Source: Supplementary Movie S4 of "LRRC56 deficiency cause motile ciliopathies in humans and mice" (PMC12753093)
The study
The authors found a homozygous LRRC56 frameshift variant in a patient with laterality defects and respiratory symptoms. They made Lrrc56-knockout mice by CRISPR-Cas9 (exons 4-12 deleted) and examined tissues that depend on motile cilia or flagella.

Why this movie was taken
It is part of the sperm analysis. Movies S3 and S4 are cited together for sperm of wild-type and knockout males. The file has no caption or genotype label; from the file order this one is probably the knockout (Lrrc56-/-), but that is not certain. According to the methods, sperm were released from the cauda epididymis of 8-week-old males into PBS at 37 °C for 10 min, then filmed through a 20x phase-contrast objective with a CCD camera. Single greyscale panel, no fluorescent marker. Scale bar 50 µm (printed). Frame interval and duration are not stated, and there is no clock; many frames are duplicates. Whether the stage or focus was moved during filming is not stated.

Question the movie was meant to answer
What do the sperm in this sample look like, and do they move, and if so how?

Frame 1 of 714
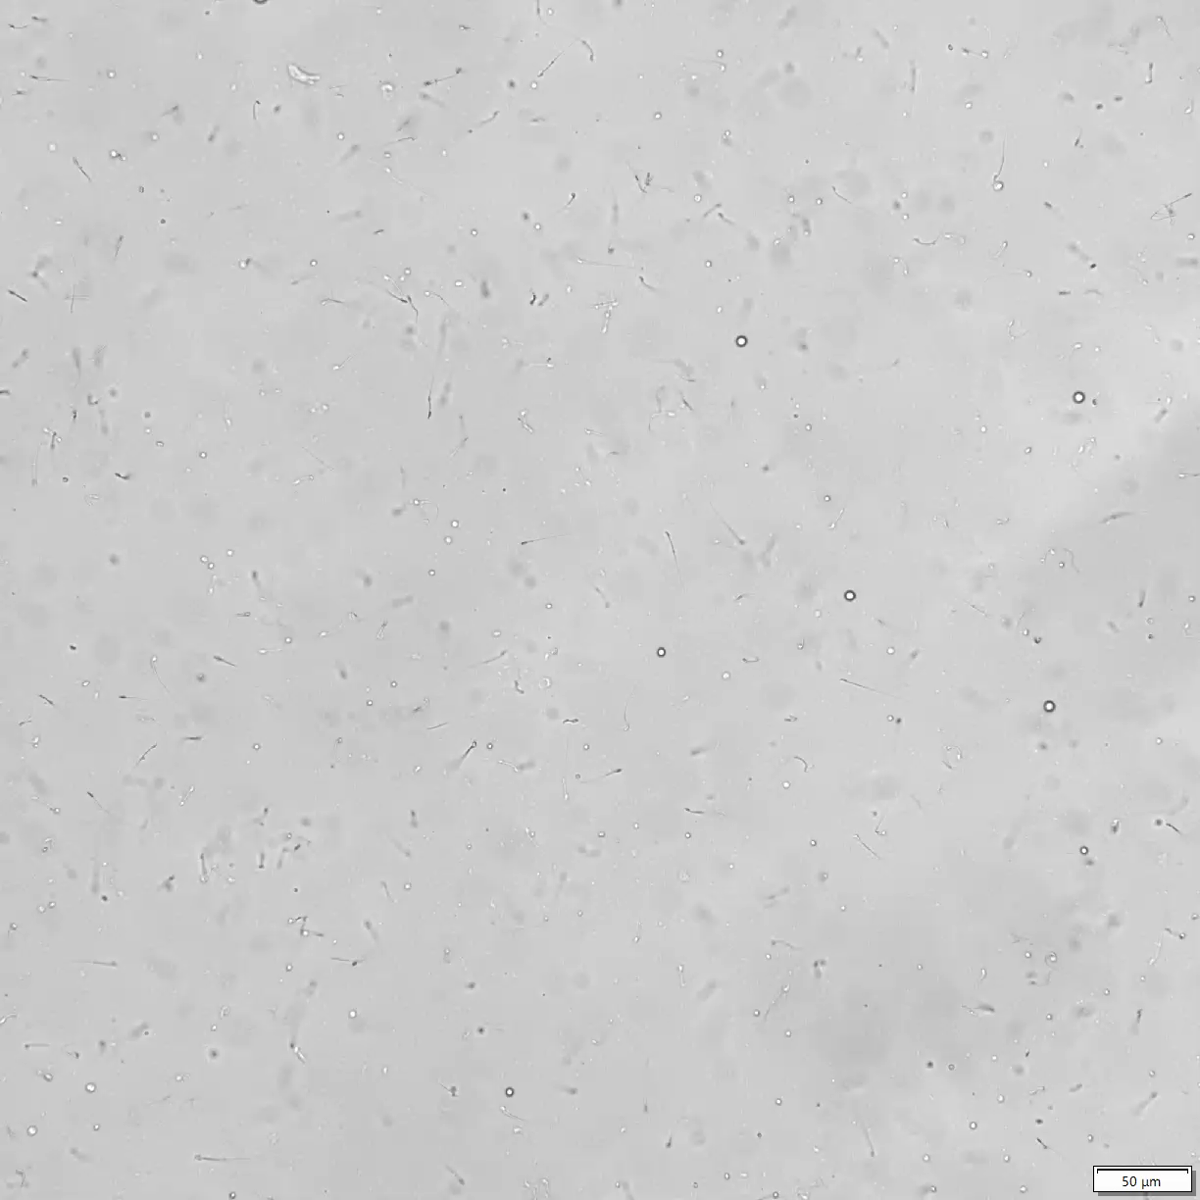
The cells here are mouse sperm released from the cauda epididymis, each built from a compact head, a mitochondria-packed midpiece and a long tapering flagellum. In a normal flagellum, dynein arms use ATP to slide the axoneme's microtubule doublets, and regulated sliding becomes a travelling bend that pushes the cell forward. Work in Chlamydomonas (where the homolog is ODA8) and trypanosomes ties LRRC56 to assembly of the outer dynein arms, which mainly set beat frequency and power [PMC11321045]. The genotype is not labelled, but the cells themselves give a hint. About 100 distinct sperm-like cells are in focus in this field. The companion movie S3 holds only about 15-20 per field, many with coiled, kinked or stubby tails, as reported for Lrrc56-knockout sperm in another mouse line, whose counts fall to about 30% of normal [PMC11832119]. This sample is therefore more probably the wild type.

At this moment the sperm lie dispersed at many depths and orientations, some sharp and others blurred out of focus. Many have a dark head and a straight or gently curved tail; others look bent or foreshortened. The sharply dark part of most cells spans only about 9-19 µm, although some have a visible tail beyond it, whereas mouse sperm normally measure about 120 µm. The dark part is probably the head and part of the midpiece, with the thin principal piece too faint or tilted out of focus. Small round bodies among them may be shed cytoplasmic droplets, cell remnants or debris. One frame cannot settle motility.

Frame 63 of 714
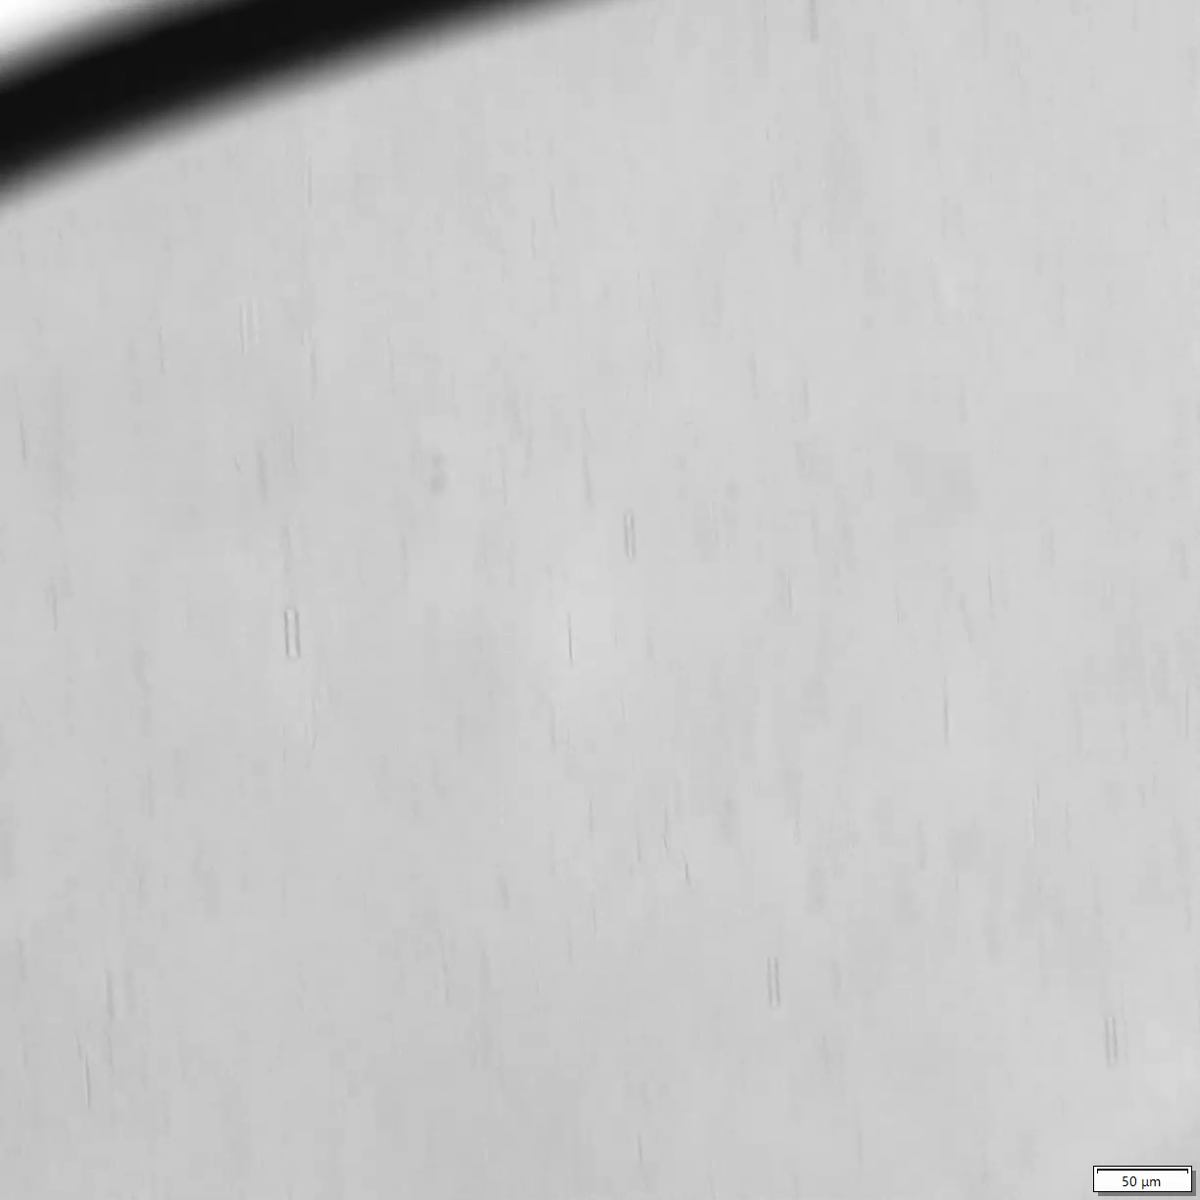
Many of these sperm are alive and driving their flagella, while others do not move. Before the field shifted, about 40% of the distinct cells lost their pose or position within 40 frames, against about 5% of the small bright bodies around them. Because those neighbours stayed fixed, drift of the fluid cannot explain this.

Some cells really swim. One sperm went head first for about 37 µm in 26 frames, turning and fading out of focus on the way, as a cell driven by a travelling bend through deep fluid would. Others beat without leaving: beside two blurred cells, one sperm was folded, then straight, then end-on, then arched, then extended again within a few tens of micrometres, probably tethered or turning in place. Their dyneins therefore have ATP and are producing large bends, which argues against a general loss of motility in this sample. Beat frequency cannot be read because the frame interval is unknown. The still cells could be immotile, dead or stuck to the glass.

The parallel streaking of every cell and particle now is the whole field being moved, probably by the stage, so it says nothing about swimming.

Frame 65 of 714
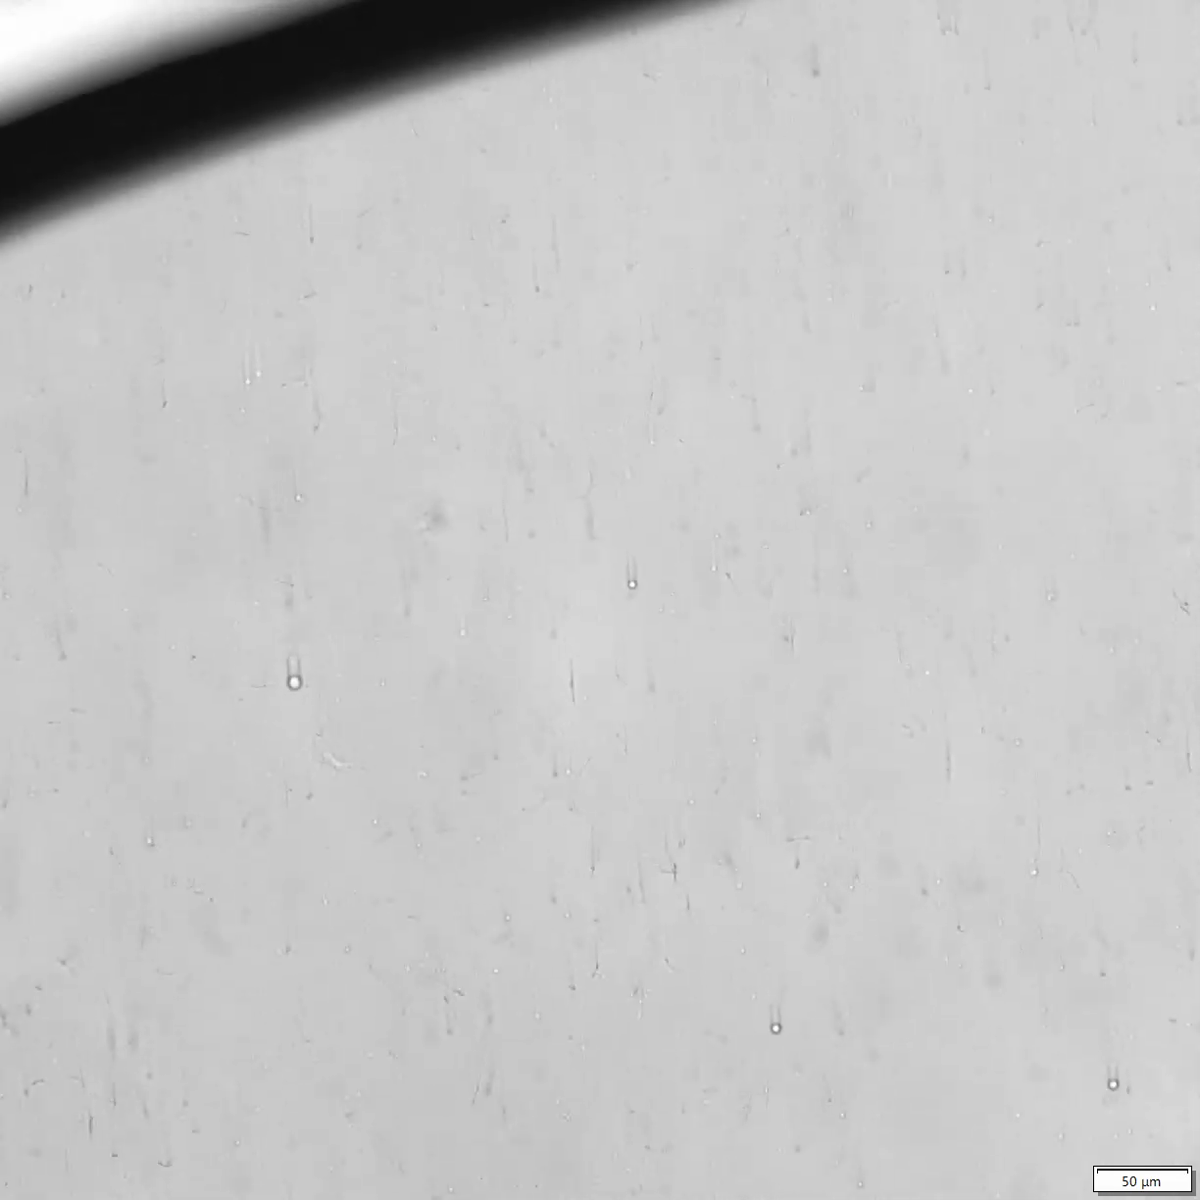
The sperm show no swimming that can be separated from the shift of the whole field over this interval. The round bodies all moved by about the same distance in the same direction, roughly 25 µm, and the dark curved edge, probably the rim of the drop or an air bubble, moved with them. That common shift supports the earlier reading of stage movement, because a sperm driven by its own flagellum would part from its neighbours.

The field is now settling enough for heads and tails to be seen again. Many short, curved or hooked cells lie at varied angles, so the sperm are dispersed here, with no common orientation that would suggest directed swimming. The thin straight lines along the direction of shift should not be read as stiff, paralysed flagella, since the round bodies carry the same smear trails. Whether these axonemes are beating has to be judged once the field is still.

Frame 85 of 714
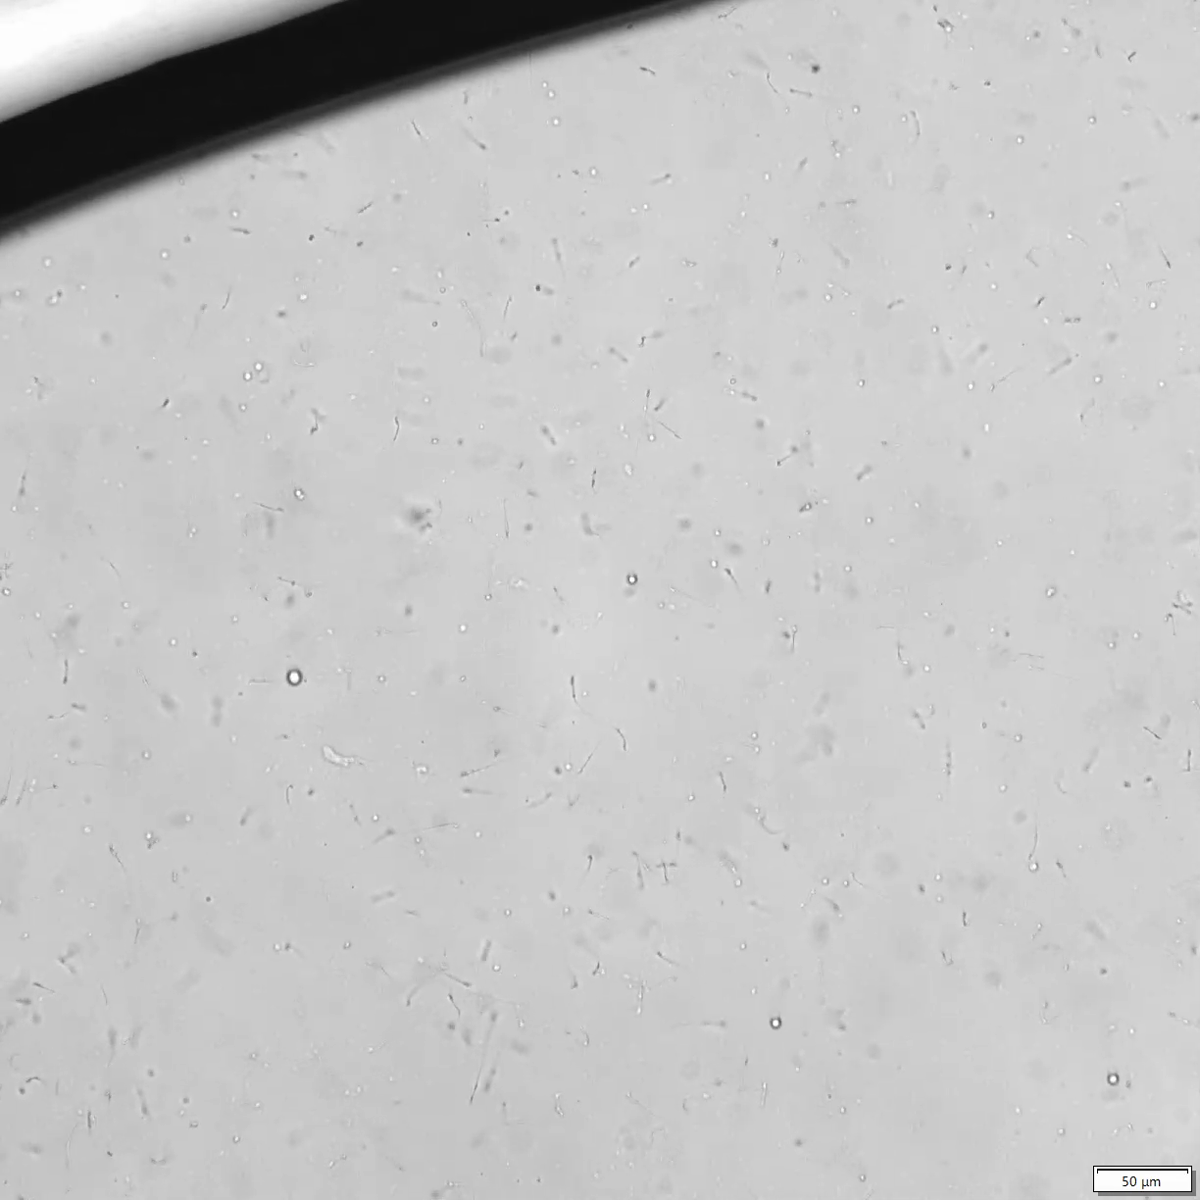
Many of these sperm hold still once the field comes to rest, but a substantial minority beat. Over about ten resting frames, 16-19% of some 90 distinct cells lost their pose or place, against 5-9% of the small bright bodies; the slight final displacement is shared by all. Faint, fast cells escape this count, so it is probably a lower limit.

The clearest case lies beside an elongated bright body: one sperm goes from hooked to almost straight and then into a broad open loop, while the round bodies nearby stay put. A bend that forms, straightens and reforms needs repeated dynein sliding, so a focus change alone is unlikely. Farther off, a slender cell near a fixed round body is sharp in one view, turned in the next and gone soon after, as a sperm rolling or swimming through the focal plane would be.

The still cells keep the same angle and bend, so their axonemes are probably passing no effective wave, through lost ATP, cell death or attachment to the glass.

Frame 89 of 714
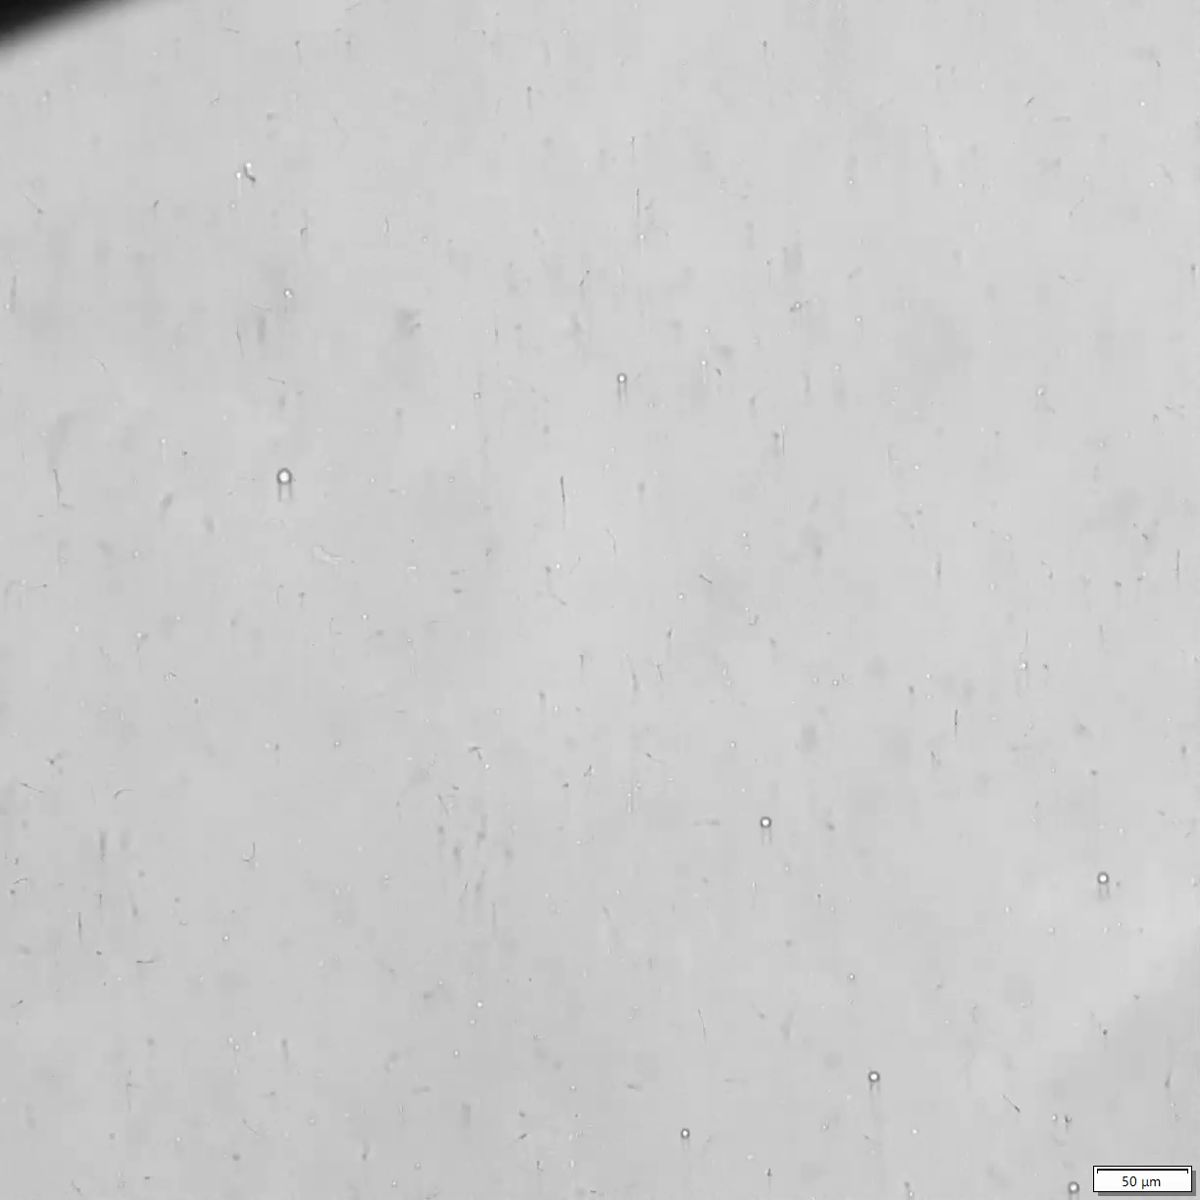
None of these sperm makes visible headway of its own over this short interval. Their heads and visible tail segments, the round bodies, the blurred clump and the dark rim are all displaced by nearly the same vector, about 110 µm, as the stage moves the sample. The smear hides flagellar waveform, and so few frames are a poor test of swimming, so this does not show that the cells are passive. The fainter tails do not mean that flagella were lost.

One sperm stands out. A dark, hooked cell lies against a pair of small round bodies and looks sharper than the smeared cells around it. Just before the shift, a fainter hooked cell already lay beside the same pair, so it is probably one sperm, held there and flexing or rolling, carried along with its neighbours. That would be a live flagellum that is tethered rather than one that has just swum in, although the smear prevents following its shape between the two views.

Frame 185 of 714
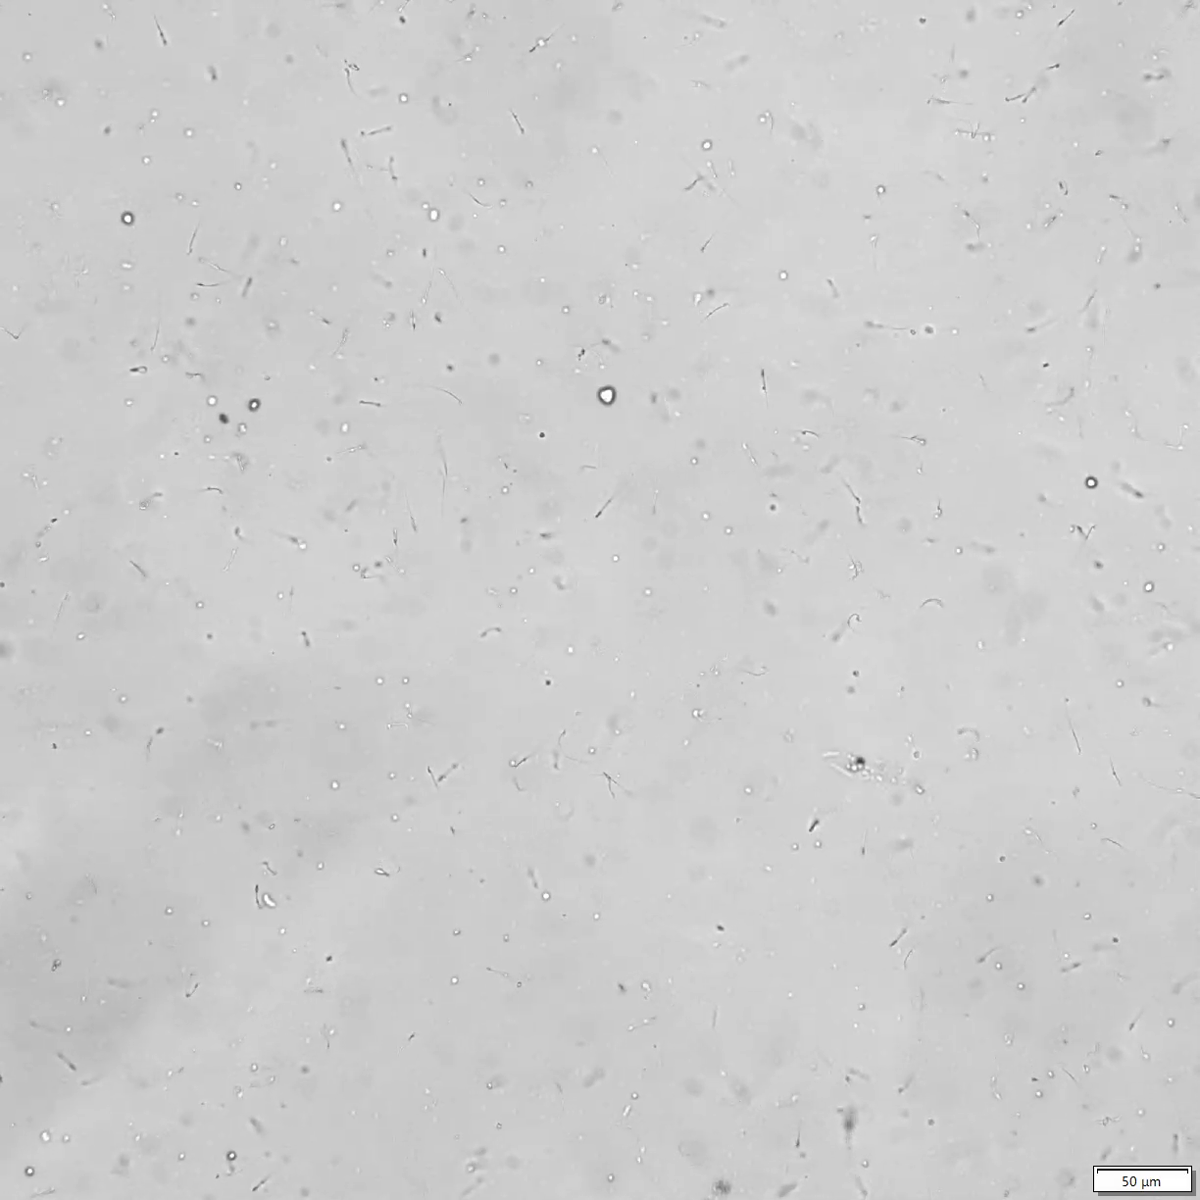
Some of these sperm beat strongly during the rests, while most keep their pose. The stage carried the population in long sweeps to a fresh region farther from the rim. Through the last sweep, of roughly 225 µm, a hooked sperm beside a bright rounded body kept both its bend and its neighbour, so that tail is probably carrying no wave, through lost ATP, death or attachment. In the final rest of 14 frames, 7-14% of some 80-90 distinct cells lost their pose, against 1-3% of the bright bodies; such a short window misses slow or faint cells.

One sperm runs through the shapes expected of an active flagellum: straight, S-shaped, hooked, folded, straight again at a new angle, then arched, all within about 20-30 µm. The S shape carries two opposite bends at once, which a passively rolling, rigid tail would not show. Nearby, another sperm wriggles beside a bright round body that does not move, first hooked, then extended with a dark head. Dynein arms in these cells are therefore sliding doublets repeatedly, even though neither cell swims far here.

Most sharply dark segments still look short, but the faint principal pieces of the beating cells appear and vanish between views, so low contrast explains at least part of this.

